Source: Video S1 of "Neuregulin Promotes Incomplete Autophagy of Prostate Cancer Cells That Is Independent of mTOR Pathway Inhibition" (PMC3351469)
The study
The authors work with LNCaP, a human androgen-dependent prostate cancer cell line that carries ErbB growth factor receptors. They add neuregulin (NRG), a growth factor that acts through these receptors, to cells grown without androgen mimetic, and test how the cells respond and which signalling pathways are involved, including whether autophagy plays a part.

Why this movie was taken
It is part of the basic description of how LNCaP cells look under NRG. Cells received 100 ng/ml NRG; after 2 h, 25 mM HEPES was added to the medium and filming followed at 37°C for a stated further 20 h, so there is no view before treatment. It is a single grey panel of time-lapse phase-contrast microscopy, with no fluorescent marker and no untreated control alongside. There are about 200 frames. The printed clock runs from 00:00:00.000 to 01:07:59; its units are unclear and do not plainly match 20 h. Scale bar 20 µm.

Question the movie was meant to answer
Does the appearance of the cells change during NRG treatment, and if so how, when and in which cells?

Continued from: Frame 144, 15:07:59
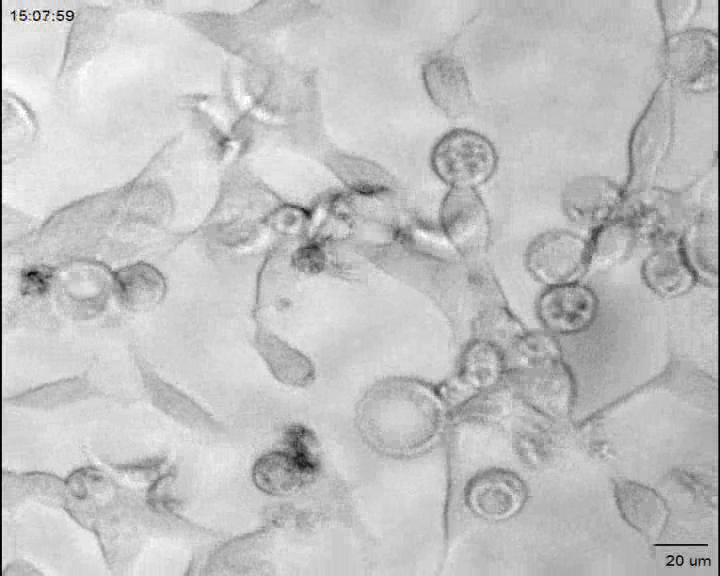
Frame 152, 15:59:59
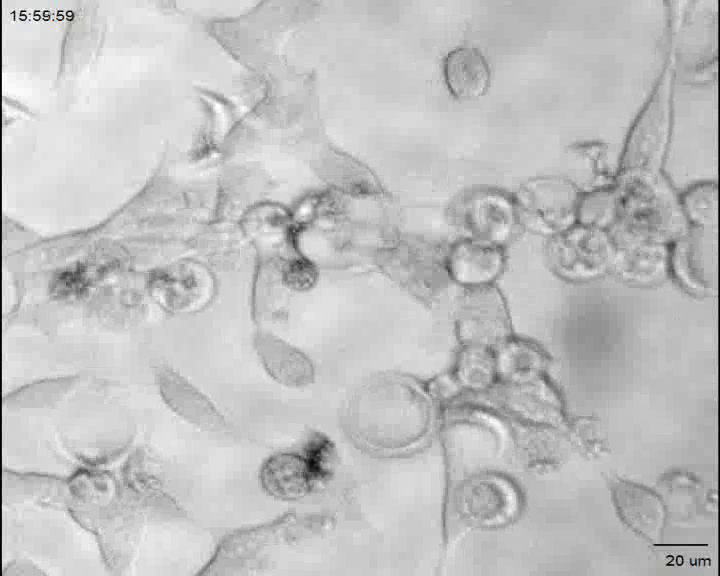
The swollen LNCaP cells keep cycling out of step, while the network around them contracts. The lower-left dome, only strands before, refills from about clock 15:35:59, and a new pale crescent appears below the central cluster by 15:55:59. The pale cell near the left edge instead loses its ring by 15:27:59, as its neighbour enlarges and becomes vacuolated. The dense cell inflates again, with a broad dark arc at 15:35:59 that folds down by 15:55:59. Repeated filling and emptying fits large fluid-filled compartments better than single-event lysis.

Right-hand rounded cells, including the one with dark clumps, draw into a tight group by 15:27:59. The blocky cell's sphere and its companion move toward the central cluster mainly after 15:39:59, as the spread cell bridging them shortens, so actomyosin tension may be pulling weakly attached cells. A process beside the cluster also withdraws, and the isolated tapering cell at the top rounds into an oval. The large ring cell holds at about 32 µm.

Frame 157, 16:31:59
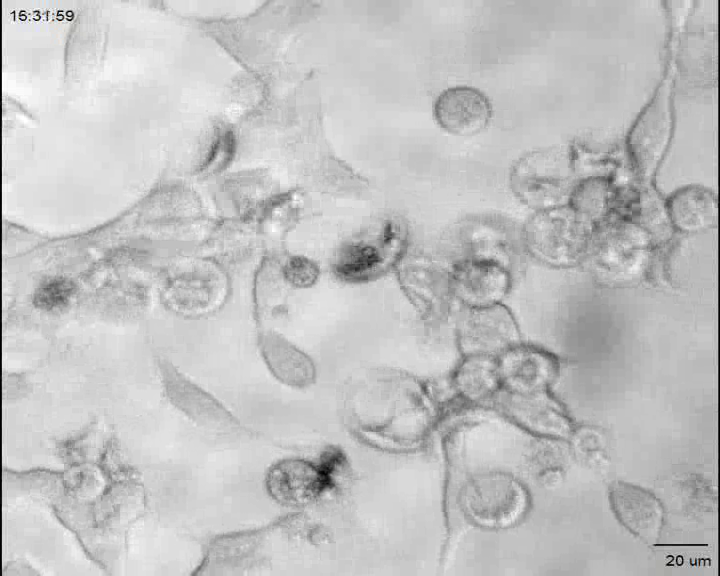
The swollen LNCaP cells keep losing their clear compartments, and the large ring cell, stable until now, joins them. Its inner border buckles into folds by clock 16:19:59 while much of its roughly 32 µm outer outline persists, which favours collapse of a large internal vacuole over whole-cell lysis. The lower-left dome and the pale crescent below the central cluster have already emptied by 16:07:59.

The dense cell refills to a rimmed dome by 16:11:59, then between 16:19:59 and 16:27:59 becomes a compact, granular crescent, leaving pale residue where its dark folds were. It has probably lost fluid and a tether and rolled, or begun terminal condensation; earlier recovery makes death uncertain.

The isolated tapering cell was not settled as an oval: it becomes ragged, narrows to a spindle by 16:19:59, then is a smooth 20 µm sphere by 16:27:59. Cortical contraction after adhesion loss fits this, though mitotic rounding remains possible. The club-ended cell stays attached.

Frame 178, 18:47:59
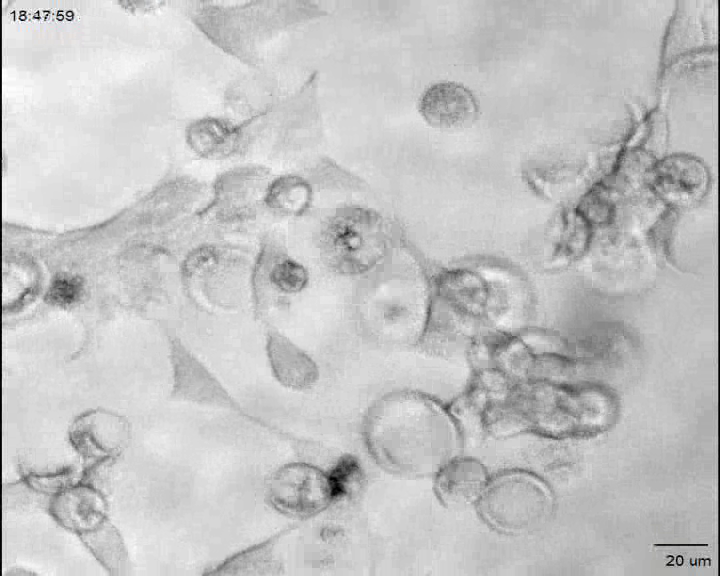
The spread cells around the central cluster lose their hold: intact at clock 17:31:59, their arch over the bare gap has drawn into a compact mass by 18:03:59. The nearby tapering cell, tied to the tip of the arch's long process by a thin strand, rounds by 17:31:59, moves about 40 µm as the process shortens and sits against the cluster by 17:43:59. Actomyosin tension outpacing adhesion would explain both, the strand hauling in a detached cell; a loose granular body moves with it, so drift in the medium may help.

The large ring cell reverses its buckling but does not settle. Folds remain along one side at 16:59:59; it is a closed ring by 18:35:59, open again at 18:39:59 and a smooth sphere about 36 µm wide at 18:47:59, so its compartment probably fills and empties within minutes. The dense cell stays a dark crescent until 18:39:59, then within eight minutes is a pale granular disc about 25 µm wide; it has probably rolled from edge-on to face-on, weakening terminal condensation.

The isolated sphere remains single after over two hours, favouring detachment or mitotic arrest over normal division. The right-hand domes fill by 16:59:59, then largely collapse.

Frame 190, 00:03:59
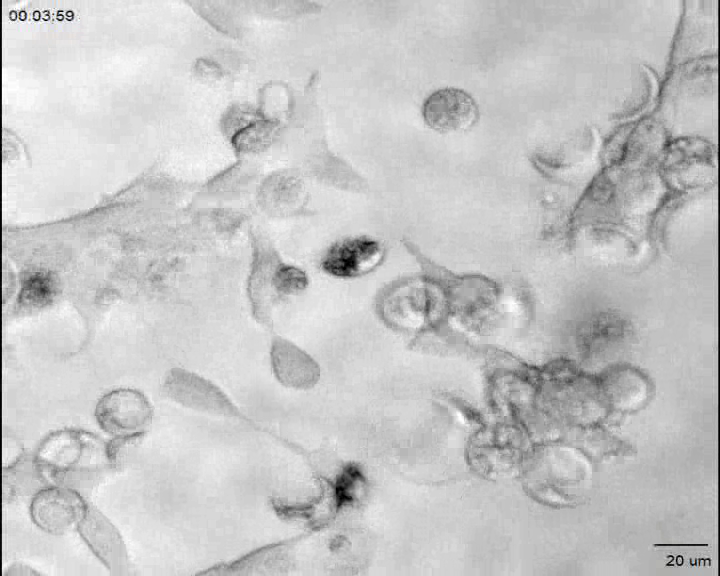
The clock passes from 19:55:59 to 00:03:59 with the same cells in place and the usual eight-minute step, so it has wrapped at 20 h, with no break in the biology.

The swollen LNCaP cells still fill and empty out of step. The large ring cell opens along one side by 18:59:59 and is a faint outline with a refractile fold by 19:23:59; it partly re-forms at 19:51:59, then fades again. Meanwhile the lower-left cells inflate into closed rings, mostly after 19:39:59, while the ring cell beside the dark body collapses to a crescent. Fluid-filled compartments explain both directions; autophagy cannot be read from this.

The dense cell switches from pale disc to dark spindle by 18:59:59, then shortens and thickens. Such a quick reversal favours a flattened cell rolling edge-on, though contraction is possible.

Tension and weak adhesion still reshape neighbours: two rounded bodies join the large cluster by 19:51:59, and a triangular cell narrows into a club. The isolated sphere remains undivided, while the teardrop cell stays attached.

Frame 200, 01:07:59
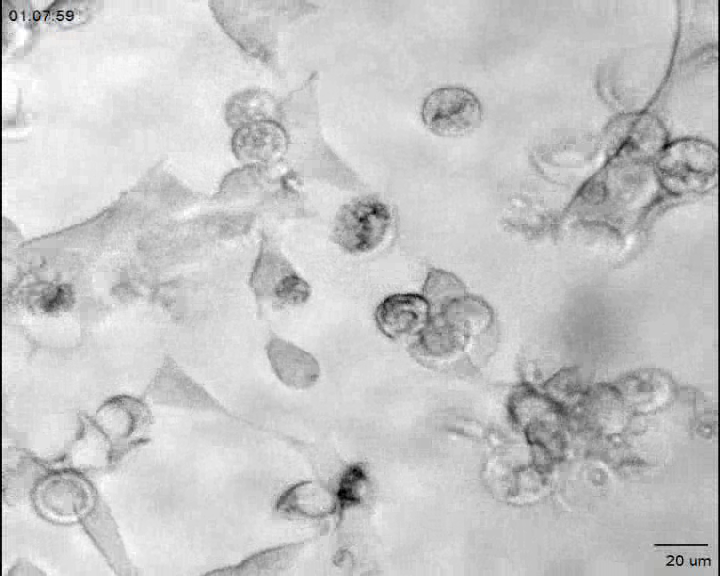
The LNCaP cells end the movie still changing out of step, with rounding, deflation and re-spreading side by side. The ring cell beside the central trio loses its clear outer zone by clock 00:35:59 and shrinks from about 26 to 20 µm with a dark rim, probably losing fluid. Its spread partner withdraws its pointed process and its bridge to the large cluster thins, fitting contraction over weak adhesion. That cluster loses its pale domes by 00:55:59, leaving strands and small vesicles, so some of its cells are probably breaking down. The cell beside the dark body refills.

The dense cell turns from dark spindle to granular disc by 00:47:59, supporting rolling. The isolated sphere, still single more than eight hours after rounding, shows a dark line from 00:35:59: first branched beside a clear patch, it changes angle and ends as a bar about 15 µm long across a 22 µm cell. A wall or fold between compartments fits this changing line better than a metaphase plate, though mitotic arrest is not excluded. The club-shaped cell flattens into a triangle, showing that contraction is reversible.

Appearance therefore changes strongly but cell by cell; NRG's role and autophagy remain untested.

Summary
LNCaP cells lacking androgen mimetic receive NRG, which in other work signals through ErbB3/ErbB2 to PI3K and ERK; this movie shows only the resulting shapes. The first frame shows cells that cannot be matched to later ones. Until about clock 03:31:59, most cells form a thin, joined network. Division is already under way: an isolated round cell splits by 00:39:59 and both daughters re-spread, and further cells round, split in two and flatten between 03:55:59 and 06:55:59. Swelling overlaps with it. One rounded cell has a clear compartment by 02:35:59, and its dome collapses and refills between 04:43:59 and 05:07:59. From about 07:00 many more rounded cells swell, clear inside and stay single, and by 10:39:59 several hold large clear compartments. Many collapse from 11:11:59, yet domes return from 12:43:59, so collapse is not always death. Contraction then outpaces adhesion, and by 18:03:59 spread cells have drawn into compact clusters. After the clock wraps at 20 h, the network at 01:07:59 is sparse, with clumped, vacuolated and fragmenting cells beside a minority still spread.

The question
Yes, appearance changes strongly, but the movie answers only partly. The network is still largely spread at 03:31:59; swollen, clear-centred spheres are isolated cases before 07:00 and common by 10:39:59, collapsed folds and clusters follow by 15:07:59, and few spread cells remain at the end. Cells respond out of step: some divide, mainly in the first seven hours, some swell and cycle, and the club-ended or teardrop cell stays attached from about 10:39:59 to the end. With the wrap, the clock spans about 21 h if it reads hours and minutes, close to the stated 20 h of filming; the first 2 h of NRG are unseen. Without an untreated control, NRG cannot be separated from androgen lack, HEPES or filming stress. Autophagy, the mode of death and the pathways cannot be read from phase contrast.

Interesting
1. Swollen cells seem to empty and refill, some within minutes: one does so between 04:43:59 and 05:07:59, and the large ring cell buckles by 16:19:59, then opens and closes before 18:47:59. This could mean giant blebs, failing volume regulation, or macropinocytic or endolysosomal vacuoles; in other cells, overgrown macropinosomes can accompany non-apoptotic death (PMC4329815). Confidence is good for the cycling, low for its cause. Fluid-phase dextran, a membrane marker, LAMP1 and LC3 reporters, a membrane-impermeant dye and bafilomycin would help separate these.

2. Some rounded cells stay undivided for hours and show a dark bar. In the upper-edge sphere (09:47:59 to 10:27:59) it borders a clear compartment, and in the isolated sphere (from 00:35:59) it is branched and shifts, so both are probably folds. A third cell's shorter bar, clearest from 12:55:59 and faded by 13:59:59 without visible anaphase, is the better candidate for mitotic delay, with low confidence. H2B-GFP imaging and phospho-histone H3 staining would test it.

3. Spread cells are pulled into clusters by 18:03:59, and a tethered, rounded cell travels about 40 µm to one in 12 minutes, suggesting actomyosin tension exceeding substrate adhesion. Confidence is good for contraction and low for mechanism. Traction force imaging, paxillin labelling and ROCK inhibition, with and without NRG, would test it.

